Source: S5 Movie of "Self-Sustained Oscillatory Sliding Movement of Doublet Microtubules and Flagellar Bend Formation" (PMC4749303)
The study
The author strips frozen-thawed bull spermatozoa of their plasma membrane and midpiece mitochondrial sheath with Triton X-100 and dithiothreitol, then adds ATP. In these sperm models, fibres made of doublet microtubules with their outer dense fibres can be extruded from the flagellum and form loops at the midpiece, so sliding can be watched directly along with the shape of the flagellum.

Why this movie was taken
It is the movie on sliding and flagellar bending together, filmed in a bull sperm model that kept both. Single panel, phase contrast with a 100x objective, no fluorescent marker. The related figures used 10⁻⁹ M free Ca²⁺; the movie's own caption does not give the concentration. The camera captured 60 images per second, but the interval between movie frames is not stated. No clock or scale bar is printed. It is unsure which figure's sperm is shown.

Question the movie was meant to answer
How do the fibres at the midpiece and the rest of the flagellum behave over time, and is there any relation between them?

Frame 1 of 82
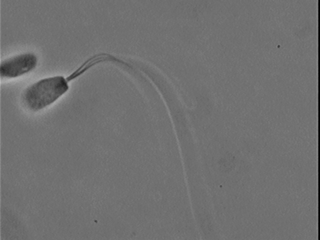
This bull sperm flagellum is a dynein-driven machine stripped to its cytoskeleton. Its axoneme has nine doublet microtubules around a central pair, and in the midpiece and much of the principal piece each doublet is paired with an outer dense fibre. The dense fibres anchor to the connecting piece at the neck. Dyneins on one doublet walk toward the base of the next, using ATP to make the two slide, and restraints on that sliding turn it into bending. Normally the mitochondrial sheath helps hold the midpiece bundle together. With it removed, a fibre driven headward against its anchor can bow outward, so a loop reports sliding while the flagellum's curvature reports bending.

Here the midpiece has already split into at least three thin fibres, which share an origin at the neck, arch apart and merge again before the principal piece. Excess length between two joined ends fits earlier sliding, though loss of the sheath could also let fibres splay. Beyond the junction, the flagellum remains one smooth curve, probably kept together by its fibrous sheath; its pale, blurred look there suggests it leaves the focal plane. One frame cannot show whether dynein is cycling now. The test is whether the fibre gaps and the distal bend change together.

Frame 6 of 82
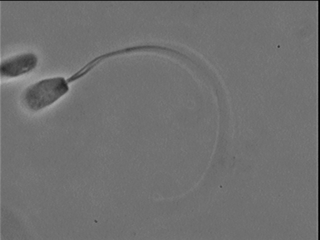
Dynein is now clearly at work: the flagellum bends actively while its midpiece fibres close up over the crest. The head stays put, probably stuck to the glass, so the change belongs to the tail. The sharp curve at the midpiece opens out, while curvature builds farther along, turning a nearly straight distal flagellum into a broad C whose tip hooks back toward the head's side. This steady, same-direction shift of curvature from base to tip fits a propagating bend rather than passive drift.

Over the same interval, the arched outer fibres flatten and join closer to the neck. The excess fibre length has probably been drawn back tipward as sliding between doublets reversed or relaxed. The gap just behind the neck does not narrow, however. There the bundle swings a little toward the concave side, and the innermost fibre, straight at the start, now bows that way while the outer ones run straighter. One fibre set may thus be losing length at the midpiece as another gains it, although a weak reverse bend alone would also bow a loose fibre. Closure and distal bending overlap, so sliding and bending look coupled, but which drives the other is not resolved.

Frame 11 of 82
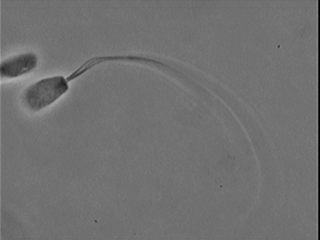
The flagellum has reversed its stroke: the midpiece is bending again and its fibres are separating again, so the closure seen earlier was one phase of a reversible cycle. The distal C begins to open first, while the midpiece bundle is still nearly closed. The midpiece then bends more sharply a short way from the neck, the flagellum beyond swings back, and at least three fibres become distinct, with the outermost bowing to the convex side of the bend.

Dyneins on one set of doublets have probably switched on and are driving some fibres headward against their anchor at the connecting piece, which makes them bow out. Because the gaps open and close with midpiece curvature, permanent splaying after loss of the sheath cannot be the whole explanation. Bending could still buckle loosened fibres passively, or rotation could expose them. Bending and separation grow together, leaving cause unresolved; the faint, out-of-focus tip limits any reading of distal propagation.

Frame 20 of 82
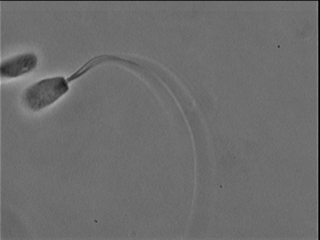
The flagellum completes the opening phase of its stroke and starts the return, and its midpiece fibres follow the same cycle. The distal C first straightens quickly as the midpiece bend sharpens and the outer fibres arch into clear loops. The loops then stay open with little change while the nearly straight principal piece keeps swinging round, so headward-slid fibres are probably held under dynein force rather than slipping freely. Only later does the midpiece crest become rounder and the loops flatten, though not yet shut, while curvature reappears farther along as a broad arc in the same direction.

This repeats the earlier order: widest separation with a sharp midpiece bend and straight distal tail, then narrowing as curvature moves tipward. That strengthens the case for reversible sliding tied to a travelling bend, probably as active dyneins switch off or opposing ones switch on. Passive buckling of loosened fibres in the bend remains possible. Since the distal tail only straightens and re-curves, this interval shows no reverse bend.

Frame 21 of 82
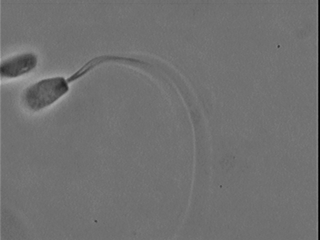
The flagellum continues the closing half of its cycle, with bend and fibre gap still changing together. The midpiece unbends beyond its crest, so the bundle there runs straighter, while the principal piece curls further round toward the head's side and curvature gathers farther from the neck. At the same time the loop loses its tipward end: beyond the crest the outer fibre can no longer be told apart from its neighbours. On the neckward side of the crest the gap is only slightly narrower, and just behind the neck it has not changed.

The gap therefore seems to shrink from its tipward end toward the anchored end. That would fit excess fibre length being drawn back tipward, probably as dyneins that drove the fibres headward release or opposing ones take over, and it resembles the earlier closure. Elastic recoil of fibres as the bend relaxes would look much the same, and slight rotation could hide part of the gap. Since both changes advance within a single frame step, this interval cannot show which comes first.

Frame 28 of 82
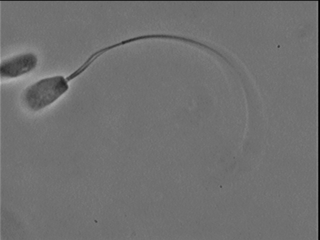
The flagellum completes its return stroke and begins to reverse, with the loops over the former crest closed. The midpiece loses its sharp crest and becomes an S: just behind the neck it bends the opposite way, while the original curvature moves into the principal piece, which curls into a tight C. The swing is fast at first, slows, then turns. At the turn the part next to the neck swings back in the same step as the C starts to open, before the rest of the midpiece follows.

The outer loops have collapsed, probably because headward sliding has reversed, but the fibres do not simply reseat. Near the neck the gap stays as wide as before, and it is now the innermost fibre that bows, on the convex side of the reverse bend, while the outer fibres run straight. Dyneins of the opposite set are probably pushing that fibre headward in its turn, although a loose fibre could also bulge there passively. Right after the turn this gap narrows abruptly by about a third as the S relaxes. A small dark mark, probably the annulus at the midpiece–principal piece junction, comes into focus beyond the point where the fibres rejoin, so the visible separation lies within the midpiece.

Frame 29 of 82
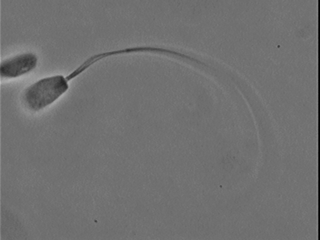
The flagellum commits to its next stroke, and midpiece bending restarts before the fibres visibly separate over the crest. The reverse curve just behind the neck straightens out, and the bend beyond it, in the same direction as the previous midpiece bend, sharpens. This swings the probable annulus and proximal principal piece toward the concave side, while the distal C opens further and its far part moves outward.

The innermost fibre loses its bow as the reverse curve goes, and the slit right at the neck is now barely resolved, while two fibres remain distinguishable a little farther along, over the new bend. Dyneins on the set of doublets that bends the midpiece this way are probably re-engaging while the opposing set lets go, but the sliding so far is too small to form an outer loop. A bend leading the gap would also fit passive buckling of loosened fibres, and slight rotation could mask early separation, so this step does not settle cause.

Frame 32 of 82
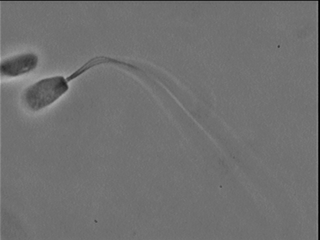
The flagellum is in the opening half of another cycle, and fibre separation now clearly follows the midpiece bend. The bend tightens step by step a short way from the neck and the principal piece swings round, its distal C unrolling until the visible part is nearly straight. Over the same interval, the slim slit becomes a loop at the crest, with about three fibres resolved and the outermost bowing to the convex side. The point where they rejoin shifts tipward, past the crest, the mirror image of the earlier closure.

Dyneins are probably driving some doublets and their dense fibres headward against the neck anchor. An outer fibre of fixed length should be pulled taut by this bend, so its bowing suggests extra length fed in from the distal flagellum, which makes purely passive buckling less likely. A taut inner fibre cutting across the bend could still widen the gap. The bend became visible slightly before the loop, but that does not establish which drives which.

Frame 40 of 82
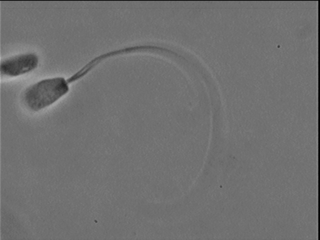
The flagellum passes through peak fibre separation and into closure, completing another opening-and-closing cycle with its phases in the same order. The loops first widen a little as the midpiece bend reaches its sharpest, with about three fibres arched apart over the crest. They stay open while the principal piece is already curving into a broad arc. Only then does the crest flatten and the outer fibres close quickly, while the distal C tightens until its tip hooks back.

Distal curvature therefore begins before the loops shut, so the gap follows midpiece curvature more closely than the bend farther along. This fits a bend travelling tipward: dyneins probably hold the headward-slid fibres until the bend moves on, then release them or are opposed, and the excess length is drawn back. Near the neck the opposite happens: the narrow slit there widens over this interval, and the innermost fibre bows toward the concave side as a small reverse bend forms. Simple withdrawal of all displaced length does not explain that, so the bow may be passing from one set of fibres to the other. Elastic recoil could contribute to the rapid outer closure; the closed bundle is dark and in focus, so defocus does not explain the lost gap.

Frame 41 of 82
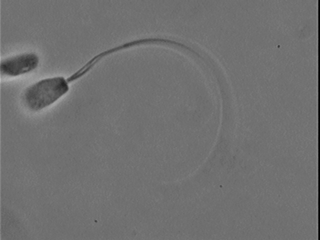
The flagellum continues its return stroke, with the midpiece still unbending as curvature concentrates in the principal piece. The midpiece beyond the small remaining kink tilts further to the convex side, carrying the probable annulus and the whole distal arc outward. The principal piece tightens into a slightly smaller C, and its faint far end moves up toward the midpiece. This again fits a bend travelling tipward, although part of the distal displacement is simply carried by the straightening midpiece.

The fibres remain joined over most of the midpiece, but the slit near the neck does not close with this unbending; its two fibres are, if anything, more distinct. Most headward-slid length has probably already been withdrawn, while a little remains displaced or the loosened fibres cannot reseat. Opposing dyneins might be starting to slide a different fibre, but a slight rotation or sharper focus could equally account for the clearer slit.

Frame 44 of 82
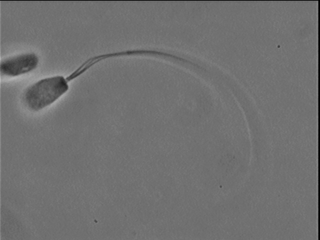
The flagellum ends its return stroke and starts the next one. The midpiece first straightens a little more, carrying the probable annulus outward. Then, in a single step, the part just behind the neck swings back toward the convex side as the distal C begins to open, while the rest of the midpiece has hardly moved. Only after that does the midpiece bend again a short way from the neck, carrying the annulus toward the concave side as the C unrolls into a shallow arc.

The turn thus begins near the neck and in the principal piece at about the same time, so neither clearly leads. The early distal opening could mean that the old bend is running out toward the tip or that interdoublet force is already changing there; the faint tip cannot decide. In bovine sperm, doublets and their outer dense fibres can slide by a few hundred nanometres at the neck itself (PMC8217517), so a reversal starting at the base is plausible.

With the new bend, the innermost fibre loses its bow, about three fibres become distinguishable toward the crest, and their rejoining point shifts tipward. Dyneins on the doublets that bend the midpiece this way are probably re-engaging and feeding fibre headward. Separation is still slight, and bend and gap grow together.

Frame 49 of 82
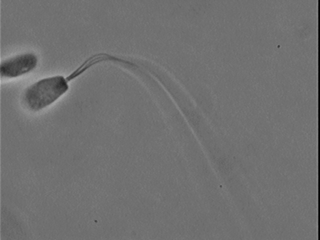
The flagellum carries out the main part of its opening stroke, and the midpiece fibres part in step with the bend. The distal arc unrolls quickly at first, then more slowly as the visible principal piece becomes nearly straight, leaving curvature in the midpiece and just beyond it. Meanwhile the midpiece kink grows into a tighter, rounded crest, where about three fibres arch apart, the outermost on the convex side, before rejoining tipward of it.

The gap keeps widening after distal unrolling has slowed, so separation again follows midpiece bending more closely than distal shape. Dyneins are probably still sliding fibres headward against the neck anchor, adding length to the loops, though fibres loosened by loss of the sheath may also spread under bending.

The principal piece goes out of focus progressively closer to the midpiece, suggesting that this stroke has an out-of-plane component. Some twist could therefore exaggerate the gap, although the outer fibre's extra arching is hard to explain by twist alone.

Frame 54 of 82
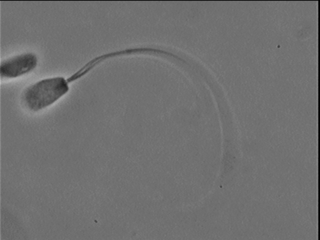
The flagellum switches from opening to closing, and its principal piece begins to curve before the midpiece loops collapse. The nearly straight distal tail first bends into a shallow arc while about three fibres stay arched apart over the crest. The crest then flattens, and the outer fibres merge from its tipward side toward the neck as the tail forms a broad C whose faint end hooks back. The gap just behind the neck keeps its width, but its shape changes: the innermost fibre, straight at first, comes to bow toward the concave side.

This repeat of the order suggests a coupling mechanism. Fibres on the convex side of the distal C need a longer path, so the growing bend may draw their excess length out of the midpiece loops. Fibres on its concave side need less and could be pushed headward, which would bow the innermost fibre at the same time; distal straightening would undo both. Dyneins in the principal piece could thus help close the loops, alongside reversed sliding or elastic recoil in the midpiece. The order does not prove that link. Sharp focus extends farther tipward as the tail returns, consistent with an out-of-plane stroke component; accompanying twist could exaggerate the closure.

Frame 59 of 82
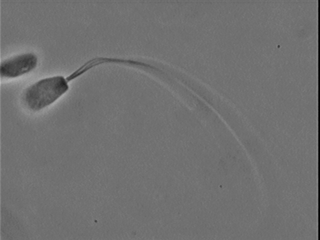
The flagellum finishes its return stroke, turns slowly, then accelerates into the next opening stroke, and its midpiece fibres again go from nearly closed to separating. At first the midpiece straightens a little more and carries the probable annulus outward, while the faint tip draws in and only the slit near the neck remains, with the innermost fibre bowed toward the concave side. Then the part just behind the neck swings back as the C opens, the midpiece bends with it, and the principal piece unrolls quickly into a shallow arc.

As the midpiece kink sharpens, the innermost fibre straightens and about three fibres begin to part toward the crest, the outermost on the convex side. This fits headward sliding of the outer fibres restarting, probably as dyneins re-engage. It also fits the fibre-length idea: the straightening distal arc needs less path on its convex side, so the excess could be pushed into the midpiece. Passive buckling would look similar at this small separation.

As at the previous turn, the base and the distal C start to move in the same step, so neither clearly leads.

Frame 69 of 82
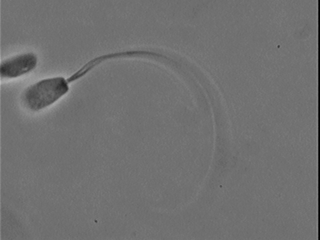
The flagellum runs through a complete opening-to-closing phase, and its midpiece fibres are displaced and recovered as before. The principal piece first straightens, then swings to the concave side as the midpiece bend sharpens. About three fibres arch widest over the crest while curvature has spread only into the proximal principal piece. The distal part then curves while the loops remain partly open. Finally the crest flattens, the outer loops collapse, and the tail hooks back in a C, with the innermost fibre again bowing the other way near the neck.

The turning points so far are 14 to 18 movie frames apart, the first interval the longest, so the axoneme oscillates fairly regularly but not like a clock. The loops reach about the same width each time, with no build-up of extruded fibre. Probably the neck anchor and distal links still restrain sliding enough for it to reverse.

The two half-cycles differ. In the opening half the outer fibres bow widely over the crest; in the return half the innermost fibre bows a little near the neck. This suggests that opposing doublet sets take turns being pushed headward, unequally. Loose fibres bulging on the convex side of each bend would give the same alternation, so opposing dyneins and passive bowing remain hard to separate.

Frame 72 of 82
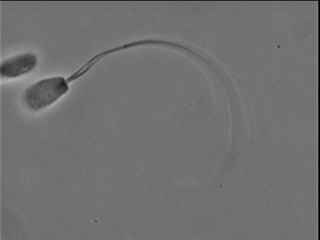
The flagellum nears the end of its return stroke: the main midpiece bend dies away while curvature moves tipward into the principal piece. The bundle beyond the slit straightens and tilts to the convex side, carrying the probable annulus outward, and the principal piece, now curving mainly beyond it, tightens into a slightly smaller C. The movement is fast at first and then slows, as expected near a stroke reversal. The proximal principal piece also comes into sharper focus, again suggesting out-of-plane motion.

The outer fibres stay joined over the former crest, so most of their displaced length seems already withdrawn. Near the neck the gap is as wide as when the loops were fully open, but here the innermost fibre makes it, bowing a little further toward the concave side as the weak reverse bend grows. The same shape appeared at this stage of earlier cycles, which makes a chance focus change unlikely, though regular twist could repeat it. Opposing dyneins are probably pushing this fibre headward; a fibre that has come loose with the sheath and cannot reseat would also keep such a gap open.

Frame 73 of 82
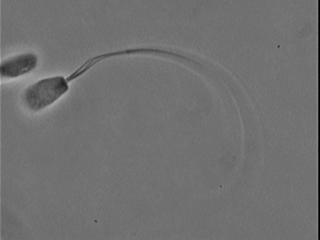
The flagellum has turned and begun another opening stroke, with the midpiece bending again as the distal C unrolls. The reverse curve just behind the neck straightens, the kink a short way farther along sharpens, and the probable annulus and proximal principal piece swing toward the concave side, while the far part of the tail moves outward. All of this appears in the same step, so as in the previous turn there is no distal lead to see. The reversal comes about 16 frames after the previous one, within the earlier range, which supports a sustained oscillation.

The fibres respond by exchanging roles: the innermost fibre loses most of its bow, and a third fibre becomes faintly distinguishable toward the new crest, while the gap near the neck keeps its width and the bundle still rejoins well before the annulus. Dyneins are probably starting to slide the outer fibres headward again, perhaps helped by excess length released as the distal arc straightens. Separation is small enough that bending of loose fibres or slight twist could produce it. The principal piece also loses focus closer to the annulus, consistent with the out-of-plane component.

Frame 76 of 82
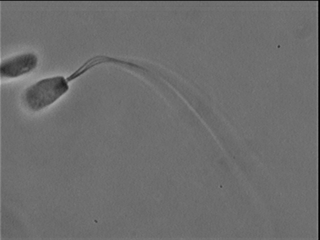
The flagellum drives through the main part of its opening stroke, and the midpiece fibres separate with a slight lag. The distal C unrolls strongly at first while the fibres barely part. As the midpiece kink tightens into a rounder crest, at least three fibres arch apart over it, the outermost on the convex side, and they rejoin farther tipward. In the last step, the principal piece is nearly straight and slowing, yet the gap still widens a little.

This lag suits fibre length being pushed headward as the distal arc straightens, probably with midpiece dyneins adding to it. The outermost fibre, about as long as the innermost between neck and junction before the stroke, now follows a path longer by very roughly 0.9 micrometres, scaled from a bull sperm head of about 9 micrometres (PMC6584538). Much of that is the longer way round the outside of the bend, yet the fibre must still have gained it from beyond the junction. Bending of loosened fibres would share this timing, and the defocused principal piece again leaves twist possible.

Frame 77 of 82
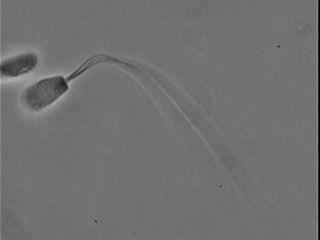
The flagellum is near the end of its opening stroke: the midpiece bend sharpens a little more and swings the almost straight principal piece toward the concave side. Beyond the bend, the tail straightens only slightly, so most of its displacement is probably the midpiece carrying it round rather than new distal bending.

The outer fibres stay clearly parted, with the crest slightly higher and narrower and the loops perhaps marginally wider. A tighter bend should take up length on the convex side, yet the outermost fibre is still arched. Headward-slid length is therefore at least being retained, probably under dynein force, with perhaps a little more added. Since the distal arc has little left to unroll, it can now supply little extra fibre, so any further widening would point more to sliding within the midpiece.

Focus is lost still closer to the neck, which fits the out-of-plane component and leaves some twist possible.

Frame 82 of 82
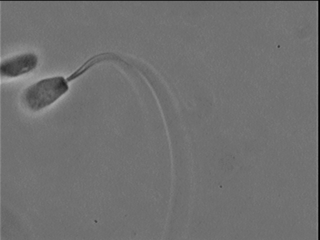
The flagellum passes from opening to closing, and the new bend enters the principal piece before the midpiece loops shut. The nearly straight tail first swings to the concave side as the midpiece bend sharpens further. During this swing the separation does not widen much but extends tipward: the outermost fibre now stands clear of the others farther along the midpiece than in any earlier cycle. Curvature then builds quickly in the proximal principal piece and spreads into a broad arc. As it does, the crest broadens and shifts tipward, and the inner fibres draw together there, although the outermost remains arched.

Because the loop lengthens while the distal tail has little left to unroll, distal straightening is unlikely to supply all of its length; sliding within the midpiece probably adds some, though the sharper bend itself also lengthens the outer path. Dyneins have probably held the displaced fibres through peak bending and are now releasing them or being opposed, while the longer convex path of the distal arc may draw length tipward. Recoil and twist could contribute, since the principal piece is still defocused. The movie ends before full closure, but the repeated cycles show reversible fibre separation in step with midpiece bending, with distal curvature starting before closure. They support sliding–bending coupling without establishing which drives which.

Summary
This demembranated bull sperm flagellum oscillates while its midpiece fibres, doublets with outer dense fibres, part and rejoin. Dyneins powered by added ATP probably slide fibres headward against their neck anchor, so excess length bows out as loops, while restraint of sliding bends the flagellum.

At frame 1, at least three fibres are parted over a sharp midpiece bend. They close over the crest by frame 6 as curvature moves into the principal piece. Reopening is visible by frame 11, followed by closure around frames 20–24. Further openings occur around frames 29–34, 44–49, 59–64 and 73–79, with intervening closures by about frames 40, 54 and 69; the last closure has only begun at frame 82. The return stroke turns at about frames 8, 27, 42, 56 and 72, intervals of 14 to 18 movie frames. Since no frame interval is given, the beat frequency cannot be stated. The loops reach a similar width each time, so fibre separation reverses rather than accumulates. During each return the innermost fibre bows the other way near the neck, where a gap persists almost throughout.

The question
The movie answers partly. It clearly shows a relation: outer fibres part as the midpiece bends and the distal flagellum straightens (frames 11, 29–32, 44–49, 73–77), then close as the midpiece unbends and the principal piece forms a C (6, 20–24, 40, 54, 69). In that C phase a weak reverse bend forms behind the neck and the innermost fibre bows on its convex side (6, 24–27, 41–42, 56, 72). Distal curvature begins before the loops shut (40, 54, 82), so the outer gap follows midpiece curvature more closely than distal shape. At several turns the part next to the neck and the distal C start to move in the same step (27, 43, 57, 73). Repetition supports reversible sliding, perhaps of alternating fibre sets, coupled to a tipward-moving bend. It does not show which drives which, because the changes overlap. Fibre displacement itself is unmarked, and elastic recoil, passive buckling or twist could contribute to the visible gaps. In companion movies of this study (S1, S4), midpiece loops grow and shrink while the rest of the flagellum hardly moves, so loops can form without a bending stroke.

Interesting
1. The bow passes between fibres: outer fibres arch widely over the crest in the opening half, and the innermost bows slightly near the neck in the return half. Opposing doublet sets may be pushed headward in turn, or loose fibres may bulge on the convex side of each bend. The alternation is clear; the cause is uncertain. Identifying the fibres by electron microscopy would test this.

2. The gap near the neck keeps almost the same width through most of the movie, open or closed, except for an abrupt narrowing by about a third at frame 28 and a slow recovery by about frame 40; a smaller dip follows at frame 57. The lasting part may come from lost sheath support, while the sudden change suggests a shift of force or a slight rotation at the turn. I am confident of the widths, not of the cause. Removing ATP or inhibiting dynein should leave a passive gap but abolish the changes.

3. The fibres' rejoining point moves tipward during opening and neckward during closing, and the outermost fibre's path grows by about 1 micrometre relative to the innermost, a rough figure scaled from head size. The midpiece and distal bend may exchange fibre length. The shift is fairly clear, the exchange speculative. Tracking marks on single fibres, or bending the distal tail with a microneedle while dynein is inhibited, would test it.

